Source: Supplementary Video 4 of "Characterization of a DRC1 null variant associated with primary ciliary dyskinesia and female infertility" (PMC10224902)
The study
The authors examine a woman with clinical signs of primary ciliary dyskinesia, a disease of motile cilia, and idiopathic infertility. She is homozygous for a nonsense variant in DRC1 (c.352C>T, p.Gln118*), a gene for a component of the nexin-dynein regulatory complex of the ciliary axoneme. They study her nasal cells by electron microscopy, high-speed video, and mRNA and protein expression.

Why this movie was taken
It is one of four example recordings used to describe ciliary beat patterns. Nasal cells were brushed from the nostril, placed in Medium 199 and kept at 37°C until analysis. Undisrupted ciliated clusters free of mucus were filmed on an inverted microscope at 300 to 400 frames per second. The text indicates that the cells are the patient's; the caption does not say so. Single panel, transmitted light, no fluorescent marker; the colours report nothing specific. No clock or scale bar is shown; the playback rate is not stated. About half of the file's frames are duplicates.

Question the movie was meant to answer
Do the cilia along the edge of this cell cluster move, and if so, with what pattern, amplitude and coordination?

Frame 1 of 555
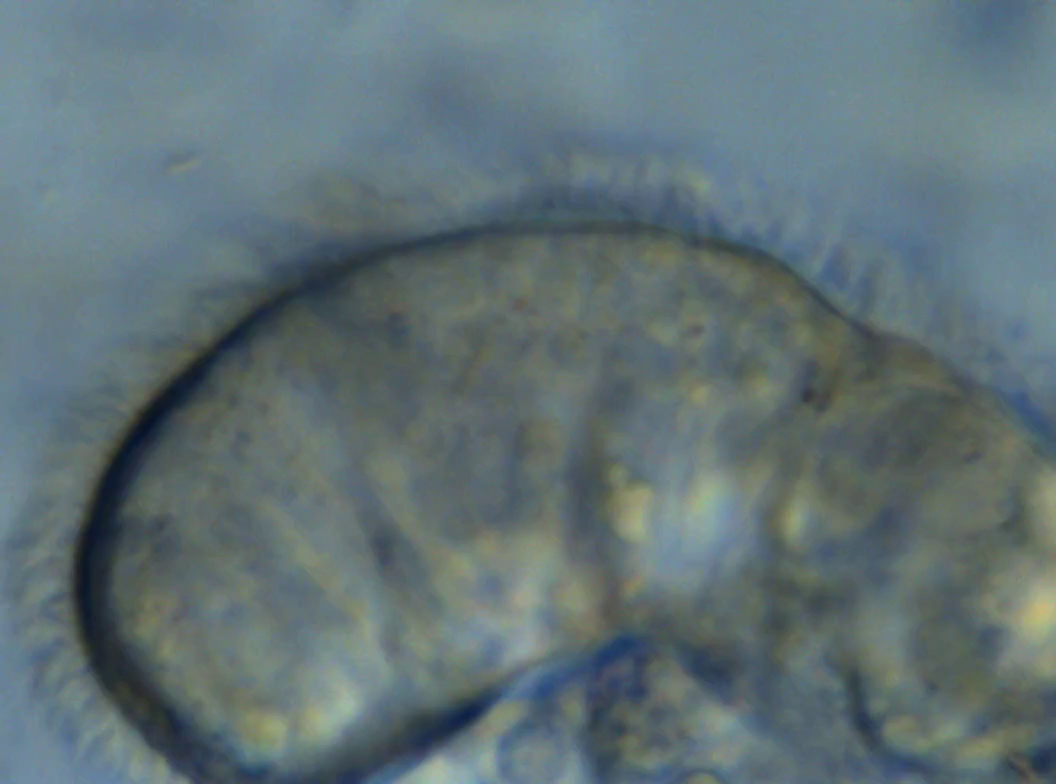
This is a piece of airway epithelium brushed from the nose, a cluster of columnar cells whose apical surfaces face out into the medium and carry a nearly continuous fringe of motile cilia around the convex border. Faint oblique lines through the cluster are probably lateral boundaries between neighbouring cells.

In each normal motile cilium, dynein arms burn ATP to slide the nine outer microtubule doublets past one another. The nexin-dynein regulatory complex links adjacent doublets, helping to turn sliding into bending and to coordinate the dyneins. Neighbouring cilia then beat slightly out of phase, as metachronal waves that move mucus. DRC1 helps build that complex, and a stop at codon 118 would probably remove most of its function. In other DRC1-deficient patients, cilia are usually still present but often beat stiffly, with reduced amplitude. The recording tests whether these cilia move, how far they bend and whether they act together.

For now, the cells have clearly built and kept their cilia: fine, hair-like shafts stand along the rounded end and over the upper border, leaning differently from one stretch to the next. That lean could be a beat phase or a resting posture, and one frame cannot distinguish beating from immotile cilia.

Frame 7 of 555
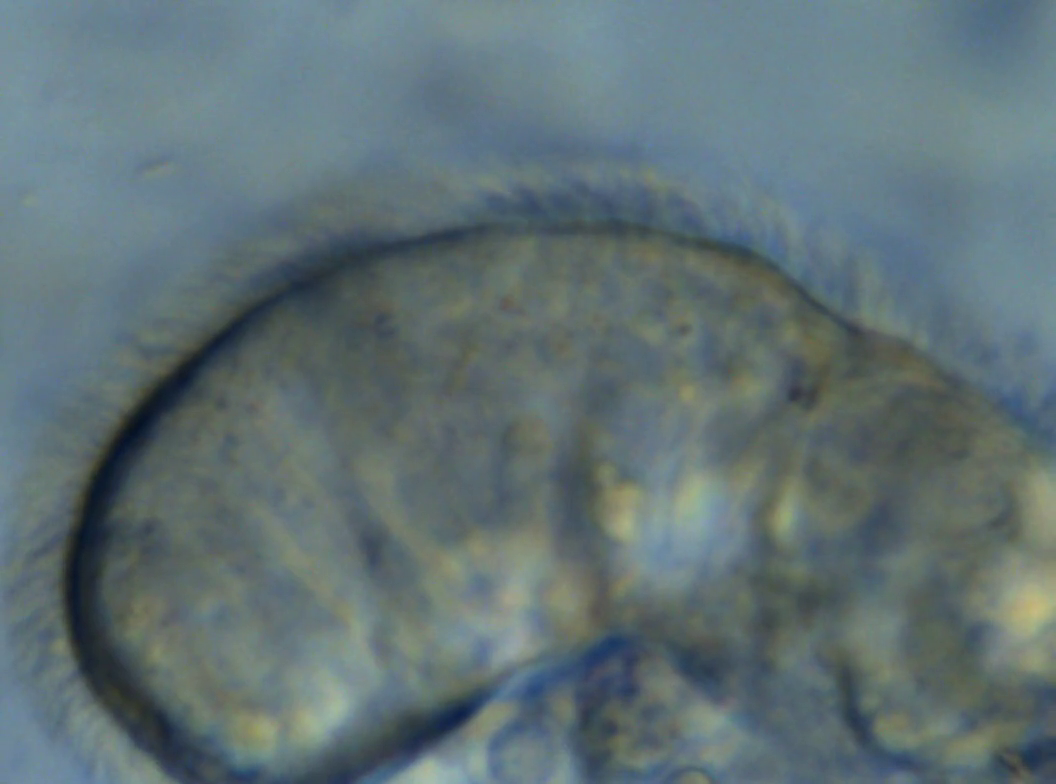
The cilia are beating: their shafts change angle relative to the apical surface that anchors them, so at least some axonemal dyneins are working. Along the top of the cluster, upright shafts pass gradually into a row of parallel, slanted ones, while on the shoulder toward the rounded end a patchy, flattened fringe becomes more even and finely resolved. This answers the question left open earlier, since a fixed resting posture would not change like this.

The whole cluster also shifts slightly toward its rounded end, but such a shift would carry cilia and cell border together and cannot explain the new angles. Two free particles move farther the same way, so the nearby medium is flowing past the cells, probably driven by the cilia, although drift is possible.

Neighbours within a stretch lean alike, suggesting local coordination. Only part of a stroke is visible, so neither its amplitude nor any stiffness expected from DRC1 loss can be judged yet.

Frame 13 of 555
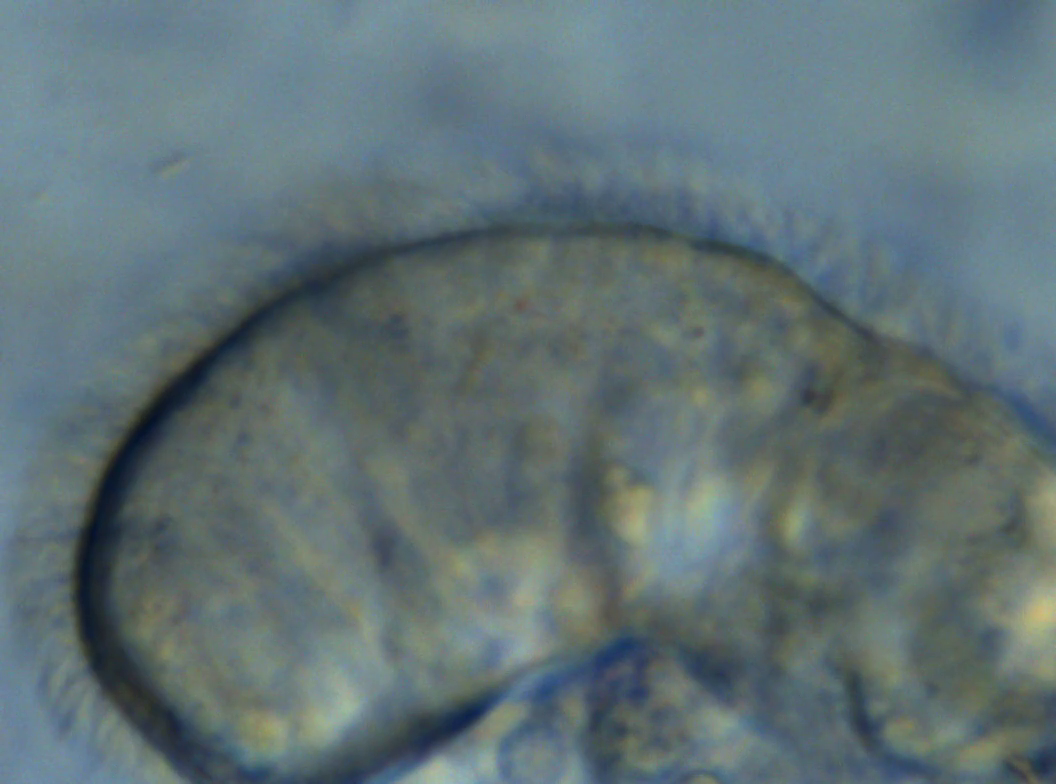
The cilia now swing back the other way, so the beat is reciprocating, and they have almost completed one full cycle since the start. Along the top of the cluster, the parallel slanted shafts rise through intermediate angles into a taller, more upright fringe. On the shoulder toward the rounded end, the evenly resolved cilia become patchy and flattened again, much as they began. The reversal probably means that dynein activity switches between opposite sides of the axoneme, so any loss of DRC1 has not abolished that switching here. Shaft bending is too poorly resolved to judge stiffness.

The cluster swings back too and reaches almost its starting place. The two free particles reverse with it, but they had travelled farther on the way out and recover only part of that path. They end displaced toward the rounded end by roughly a tenth to a fifth of a cilium length. The medium therefore sways back and forth with a small net step. Vibration of the whole preparation would return particles and cells together, so ciliary pumping or a background flow fits better.

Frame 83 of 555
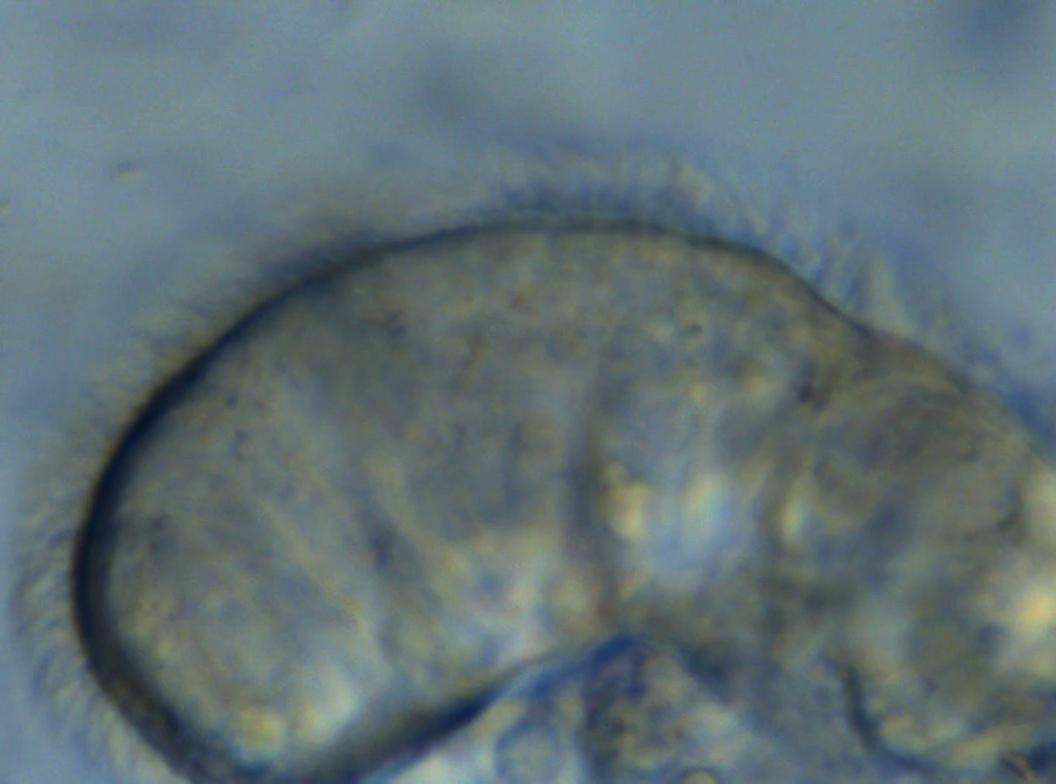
The cilia keep beating all around the exposed border, and about three more beats can be counted before frame 58, each lasting roughly 14 frames. After that, the cluster's rocking takes only three or four frames, so later moments lie about four times farther apart in time. If the early frames were consecutive at 300 to 400 per second, the rate would be 22 to 29 beats per second, around the top of the usual 8 to 25 (PMC7312665). Some may be missing there too.

The tips swing through roughly a quarter to a half of the fringe height. Those at the rounded end and over the top turn almost together, while those on the slope into the dip lead by about a third of a beat, which hints at a metachronal phase lag. Over the shoulder and top, the outer shafts trail the middle ones slightly, as expected if a bend travels outward rather than a stiff rod pivoting.

The cluster rocks once per beat. The free particles swing about one and a half to two times as far and trail it by about a quarter cycle, which favours ciliary forcing over shared vibration. They also drift toward the rounded end.

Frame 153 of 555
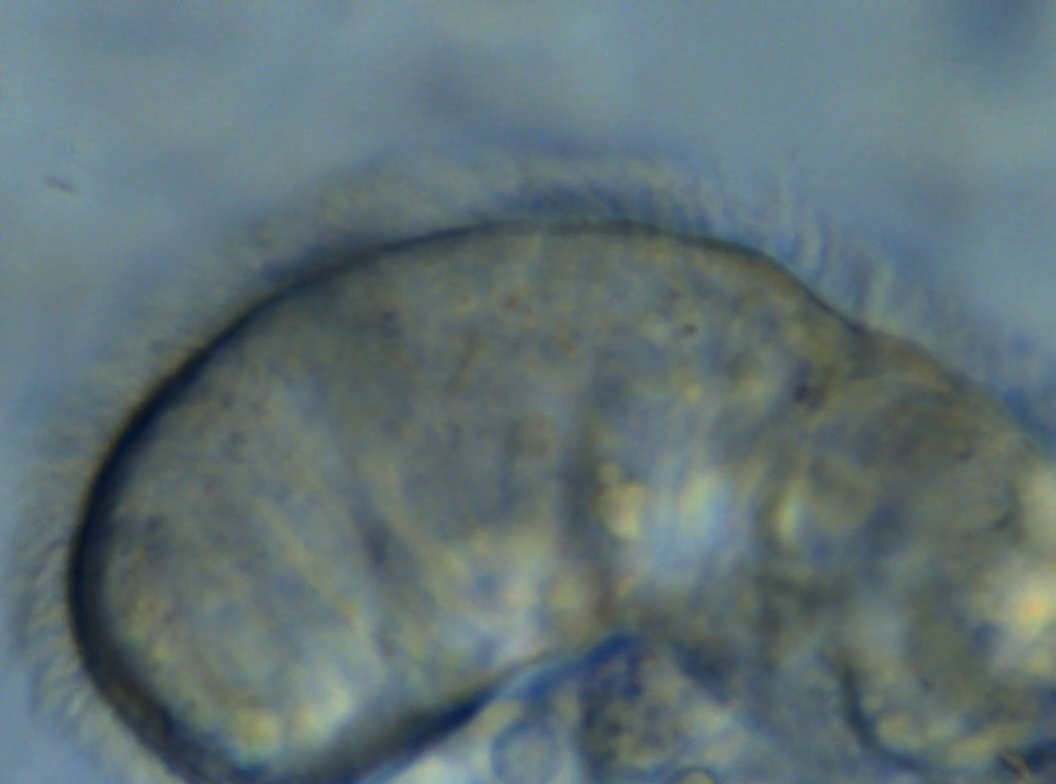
The cilia are still cycling, and the rounded end shows it best: its shafts leave the close, slanted row, stand out loosely from the apical surface, then fold back into nearly the same slant. Shafts that swing out and return must be pivoting over a visible angle, so dynein-driven sliding is being converted into more than a tip flicker, even if DRC1 is missing. Whether they bend along their length or swing stiffly is still unresolved.

In the dip, the pointed tufts have opened into separate, nearly parallel shafts, while the shoulder fringe has become taller and fuller. The tufts were therefore passing groupings of neighbours, not fixed clumps, and regions still differ in posture.

The remaining free particle keeps drifting past the rounded end in uneven steps and has tilted, while the cluster shifts only slightly. Its turning probably reflects shear or tumbling in the moving medium; ciliary pumping could contribute, but background flow remains possible.

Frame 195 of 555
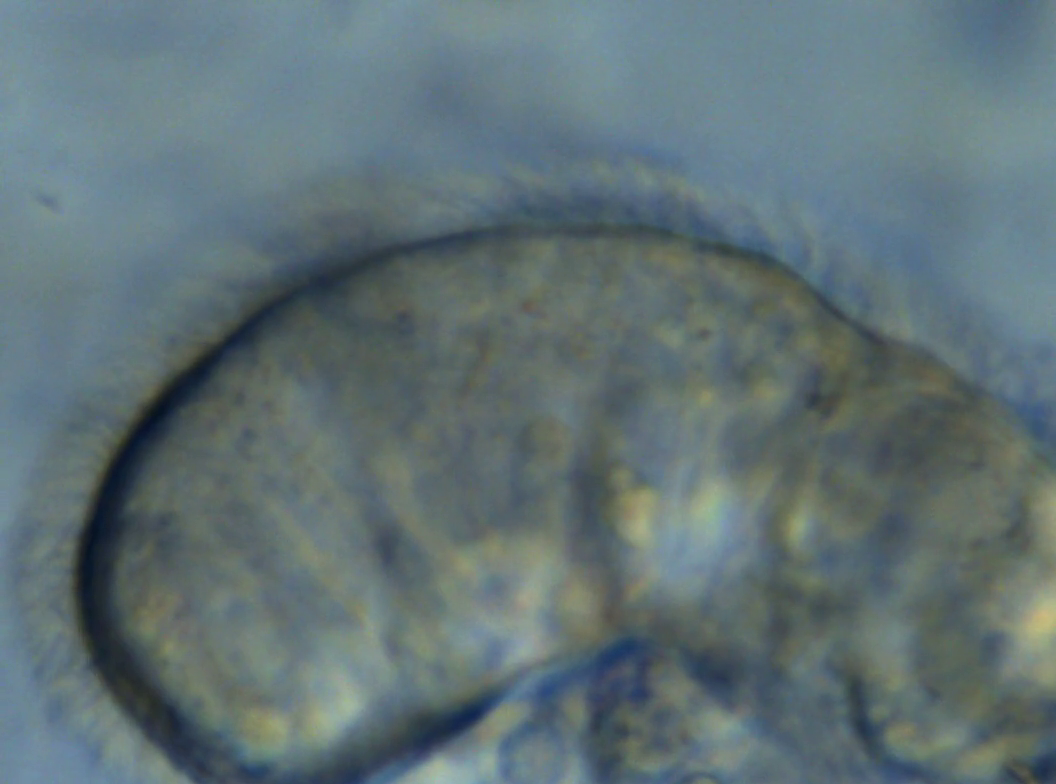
The cilia go on beating without any sign of tiring or stalling, and the dip gives the clearest view of it. Its separate, upright shafts tilt into a low, indistinct fringe, then stand up and sink again more than once. Dynein activity is therefore still being switched back and forth, but the sampled moments are too sparse to yield a beat frequency.

As the dip fringe lies low, cilia over the top of the cluster form a neat oblique row, and those at the rounded end change from a coarse, slanted fringe to a finer, more even one. Neighbours thus remain locally aligned, without a wave that can be traced. The cell bodies shift slightly but keep their shape, so the cilia are moving against a nearly rigid base.

The free particle jitters and gains less than about one cilium length, suggesting weak net transport where it floats. It lies beyond the cilia tips, so this cannot show that pumping is impaired by DRC1 loss.

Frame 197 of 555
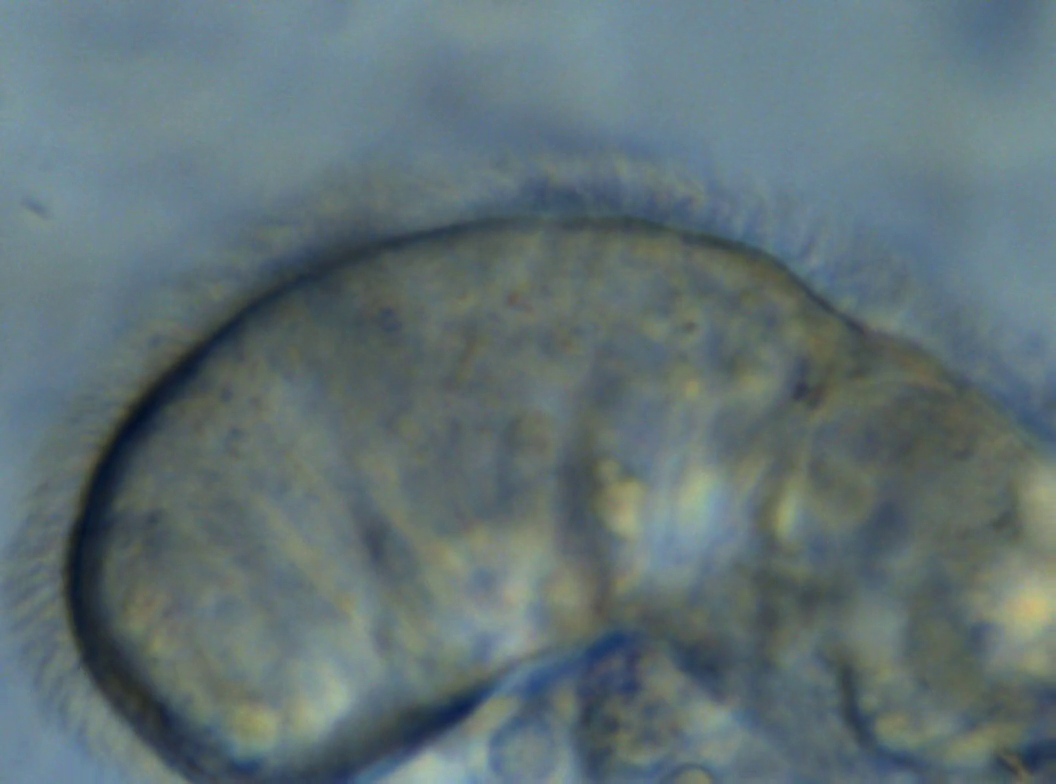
The cilia at the rounded end pass through part of a beat quickly: a fine, even fringe becomes coarse shafts lying steeply along the surface, then a regular row of parallel shafts angled farther outward. Dynein-driven sliding is therefore turning many axonemes the same way over a short span. Over the top of the cluster the oblique row loosens, while the low fringe in the dip stands up as short, splayed shafts, so the regions are again in different postures. A phase gradient could explain this, but no crest can be followed between them here.

Such large changes between successive frames fit the sparser sampling that began near frame 58: a full rocking cycle now spans only three or four frames, so one step covers a quarter of a beat or more. Stroke speed and stiffness from DRC1 loss cannot be read from it.

The cluster and the free particle shift toward the rounded end by similar amounts. The particle's step is thus mostly shared motion, not evidence of pumping.

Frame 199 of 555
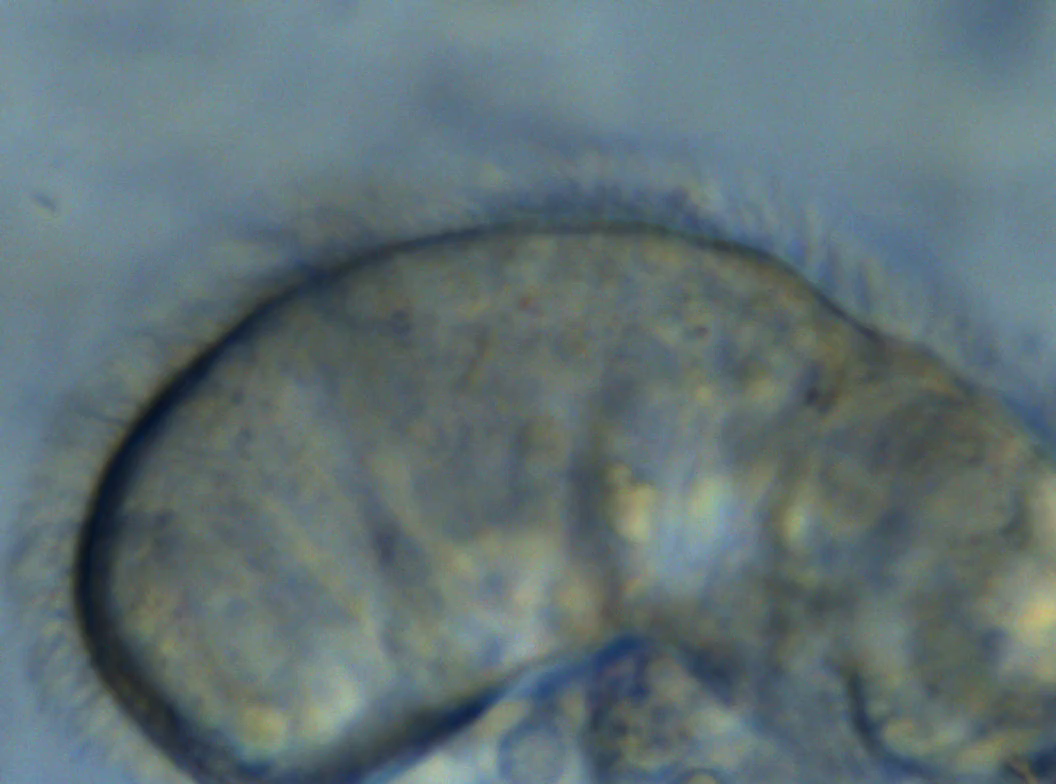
The cilia at the rounded end lose their shared angle as they keep moving: the regular row loosens at once into a ragged fringe, and further up the flank a few single shafts stand apart at differing angles. Neighbouring axonemes therefore seem to drift out of phase for part of the beat, although motion toward or away from the viewer could also blur the row. In the dip the cilia do the opposite. Their short, splayed fringe rises into taller, nearly parallel shafts; since cilia cannot lengthen this quickly, they must be swinging upright into the focal plane.

Local alignment is thus transient and differs between regions, as expected from fluid coupling between cilia at different phases. Losing DRC1 could loosen it, but ordinary beating could look similar here.

The cluster recoils away from its rounded end, mostly in one step. The free particle follows along that axis but also moves slightly outward from the epithelium, so the motion is not entirely shared; this is too small to demonstrate pumping.

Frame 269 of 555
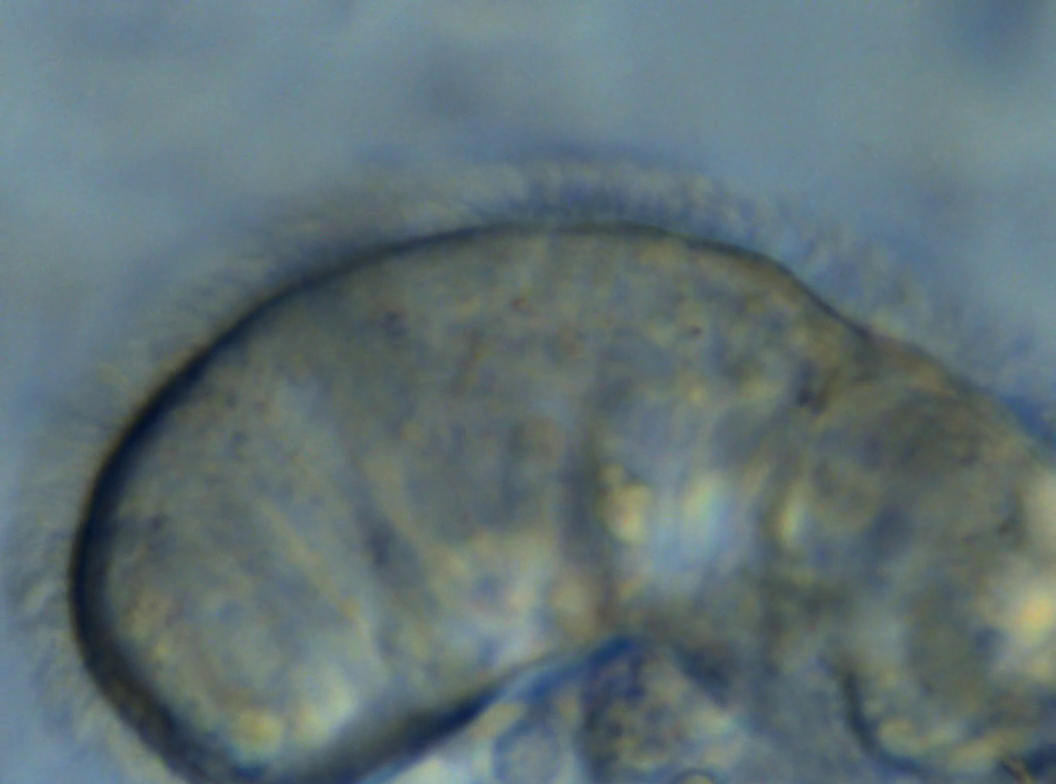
The cilia are still cycling, and the regions swap roles: those that stood in register now scatter while others line up. In the dip, the tall parallel shafts persist briefly, then give way to a lower, less distinct fringe. Along the shoulder, the ragged cilia resolve into fine, evenly slanted shafts, and at the rounded end coarse slanted rows alternate with looser fringes. The dyneins are thus still driving reversals, and the alignment lost earlier is recoverable, so that loss was a passing phase of the beat rather than cilia progressively falling out of step. DRC1 loss could still be reducing the bend; the shaft curvature is too poorly resolved to tell.

The free particle drifts past the rounded end by about one cilium length and leaves view, far more than the cluster's small shift the same way. Its path now runs more nearly parallel to the flank, which revives slow net transport. Cilia pumping along the surface could produce it, but so could background flow.

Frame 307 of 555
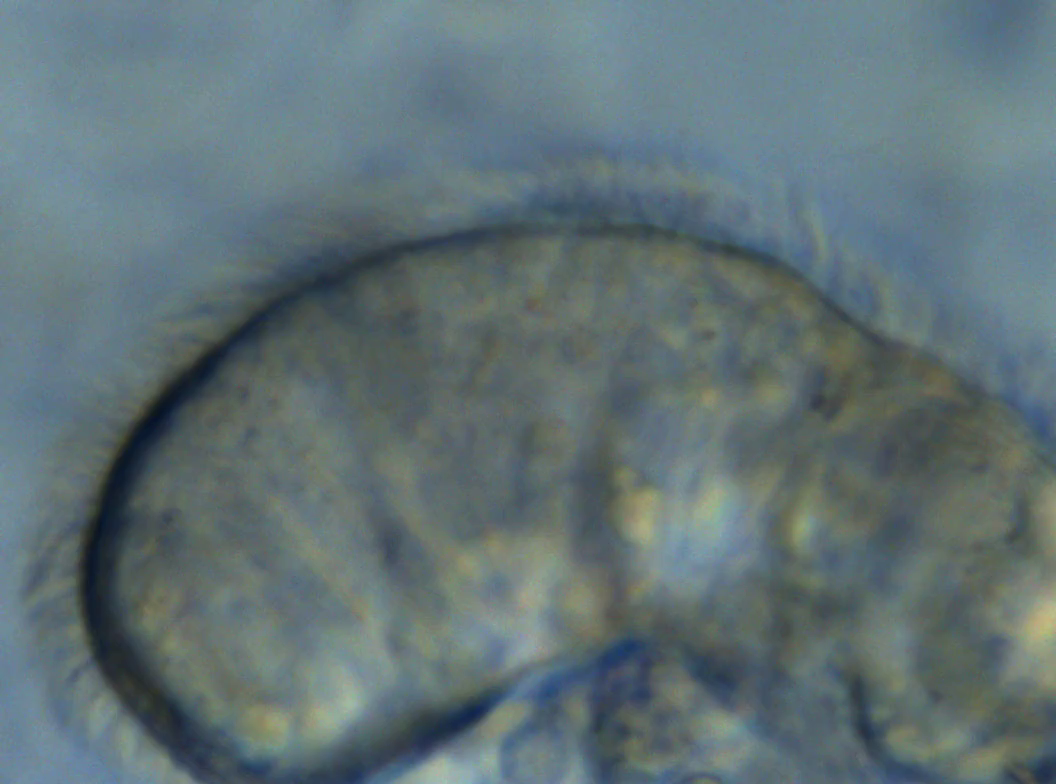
The cilia continue to beat, and the whole cluster rocks with them. At the rounded end, a loose fringe becomes coarse, slanted shafts, loosens again, then returns to a steep slant with several distinct shafts. When the cluster recoils from that end, the shoulder fringe tends to darken and the fringe over the top to brighten, so posture there, or focus, changes with the rocking. The rounded end follows it less clearly. Cilia pushing on the medium should push back on the cells that anchor them, so the beat could be rocking this free edge. Since the rocking and the beat shared one rhythm while frames were closely spaced, vibration unrelated to the cilia is the weaker explanation, though not excluded.

In the dip, the low fringe rises, sinks, then stands up as long, splayed shafts, one clearly separate from its neighbours. The regions may hold a phase relation, although no wave can be followed here. Repeated, wide swings argue against near-immotility, but subtle stiffness from DRC1 loss remains possible.

